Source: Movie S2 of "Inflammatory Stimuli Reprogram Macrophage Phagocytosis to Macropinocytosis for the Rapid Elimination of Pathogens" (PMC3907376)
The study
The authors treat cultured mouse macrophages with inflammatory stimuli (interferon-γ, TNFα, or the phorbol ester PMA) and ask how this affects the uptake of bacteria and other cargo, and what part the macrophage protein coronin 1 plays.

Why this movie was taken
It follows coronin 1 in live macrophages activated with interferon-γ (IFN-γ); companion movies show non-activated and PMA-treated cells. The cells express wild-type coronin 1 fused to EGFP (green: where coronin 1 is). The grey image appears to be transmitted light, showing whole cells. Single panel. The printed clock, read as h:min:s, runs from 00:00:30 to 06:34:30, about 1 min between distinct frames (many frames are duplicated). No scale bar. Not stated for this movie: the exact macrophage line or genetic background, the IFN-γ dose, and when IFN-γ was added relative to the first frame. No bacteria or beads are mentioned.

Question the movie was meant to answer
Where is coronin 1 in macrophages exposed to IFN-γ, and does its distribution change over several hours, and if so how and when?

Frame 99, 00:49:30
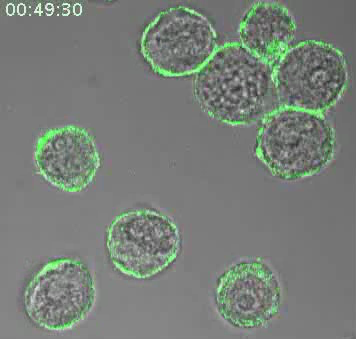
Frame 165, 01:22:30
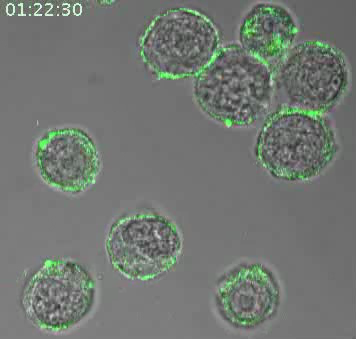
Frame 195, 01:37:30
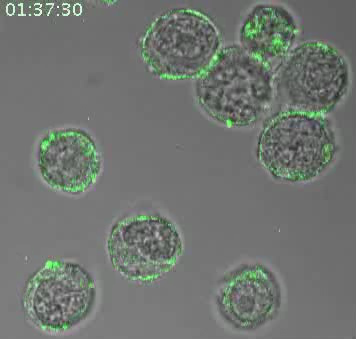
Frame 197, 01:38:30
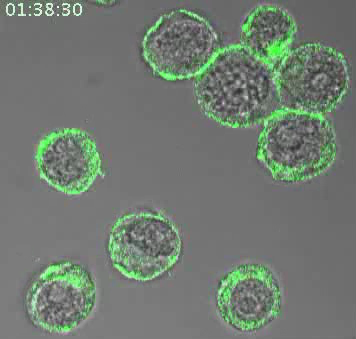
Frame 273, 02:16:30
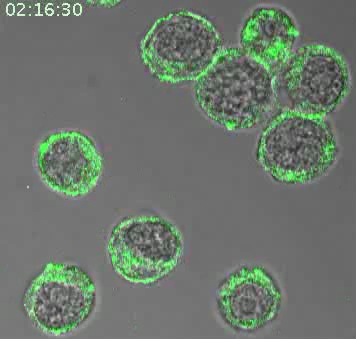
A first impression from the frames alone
Coronin 1 builds up in the cytoplasm while a cortical pool stays. Seen: most cells keep a coronin 1 rim with a mostly clear interior when refocused at 49 min. By 98 min the zone beneath the rim is labelled, and it fills further by 2-4 h, while thin rims persist to the end. The far-end cell's inner crescent grows between about 1:39 and 2:16 without a refocusing step and without its rim brightening. Inference: release from the cortex may be only part of the process; new synthesis, slower turnover or unmasking of an existing cytosolic pool could also contribute. Established: coronin 1 binds F-actin and membrane, so two pools could have different roles. Caveat: the first clear appearance coincides with a refocus, so a detector-gain change could exaggerate it.

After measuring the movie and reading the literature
Coronin 1 moves inward while a rim remains
In this one movie, coronin 1 in interferon-gamma-treated macrophages gradually takes up more of the cell interior while a thin edge layer remains, as the paper already reports; a sudden brightening of the picture at 1:38 means the movie cannot show where the inner protein came from.

What this movie cannot test comes first. Nothing here labels coronin 1 at the edge and follows it inward, and brightness jumps at 1:38 for an unrecorded reason. The origin of the inner protein is therefore undecided.

The redistribution itself is seen. Nine cells were outlined. In nearly matched focal planes the inner share rises in 9 of 9 cells between 0:50 and 2:35, median 0.27 to 0.49. Restricted to the bright side of the jump, 1:40 to 2:35, it rises in 7 of 9, clearly in 5. With no step at all, 1:40 to 2:23, deep signal rises in 6 of 9, of which 4 are informative; two cells lose deep signal, and sub-rim signal rises in only 2. A thin rim persists. Non-activated cells show a rise in 1 of 6; PMA-treated cells in 10 of 11.

The jump distorts the amount. All nine cells brighten within two minutes, median 2.8-fold, against 1.0- and 1.24-fold at other refocusing steps. I asked whether brightening alone could explain the interior. A curve learned from other cells' rims predicts too little inner signal in 9 of 9 cells, while the earlier interval 0:02-0:50 behaves as expected, 3 of 9. However, dim rim and interior pixels brighten alike, and inner signal was flat in drifted planes until 1:37, so unmasking of a dim pool contributes to an unknown extent.

Relocation of existing protein remains the best explanation. From 1:40 to 2:35 the rim falls in 8 of 9 cells; summed, it loses 83 units while the interior gains 36. Yet cell by cell the balance is uneven: in C the interior gains 13 for a rim loss of 1, and in the PMA movie the summed inner gain is about twice the rim loss. One plane, bleaching and focus could cause this, but the first reader's extra source is neither shown nor excluded. Against much synthesis, lysate blots in Fig. 6A show no large change by eye.

The source paper reports the finding: text, Fig. 3A,B with rim and interior together at 4 h and an exchange incomplete at 10 h, and Fig. 4A. A cytosolic pool in resting J774 cells is also known, as cited in PMC7497283. What remains is a measurement and a warning about the brightness jump at 1:38.

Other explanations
1. Pre-existing dim cytosolic pool made visible by the brightness jump: about 20% as the main cause. For: inner signal is flat in drifted planes until 1:37, then appears within 2 min; dim rim and mid pixels brighten alike; resting J774 coronin 1 is quoted as only 20% membrane-bound (PMC7497283). Against: the rim-trained curve under-predicts the interior in 9 of 9 cells, and 7 of 9 rise after the jump.
2. New synthesis or slower turnover: about 10%. For: inner gain exceeds rim loss in cell C and in S3. Against: a 2-min rise in 9 of 9 cells cannot be synthesis; totals fall in 7 of 9 without a step; coronin 1 lysate blots with and without IFN-gamma in Fig. 6A show no large change by eye (20 h, with BCG, not quantified).
3. Focus only: about 5%. Against: nearly matched planes differ; S1 with drift and refocusing shows no rise. For: inner signal falls with drift in several cells.
4. Detector gain alone is not favoured: noise-to-mean slope rises from about 3-4 to 4 only, a weak test on compressed video. Excitation, pinhole or display remain possible; the cause is unknown.

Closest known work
Nearest: PMC3907376 (opened), the source, reporting the same shift and, in Figs 3A and 4A, rim and interior together. Left as new: only the per-cell rim and interior measurement and the warning about the 1:38 jump; no new biology.
PMC7497283 (opened): platelet Coro1 about 36% membrane-bound and mostly cytosolic, citing 20% membrane-bound in J774 macrophages; no membrane-cytosol translocation on stimulation. Same: two pools. Differs: cell and stimulus.
PMC6049072 (opened, passages): review restating the switch to macropinocytosis.
PMC10970242, PMC7606305: seen in search only, not opened.

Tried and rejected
My first report said the 1:38 step is mostly a global brightness change and that transfer from the rim is sufficient. Both are withdrawn as stated: the rim-trained curve under-predicts the interior in 9 of 9 cells, and the balance fails in cell C and in S3.
Segmentations in checks were misplaced and the radial edge finder in a check lost its centres; their cell values are not used. A check gave no output; a check failed on a missing frame. The coarse mask for S1 and S3 was replaced by per-cell ellipses.

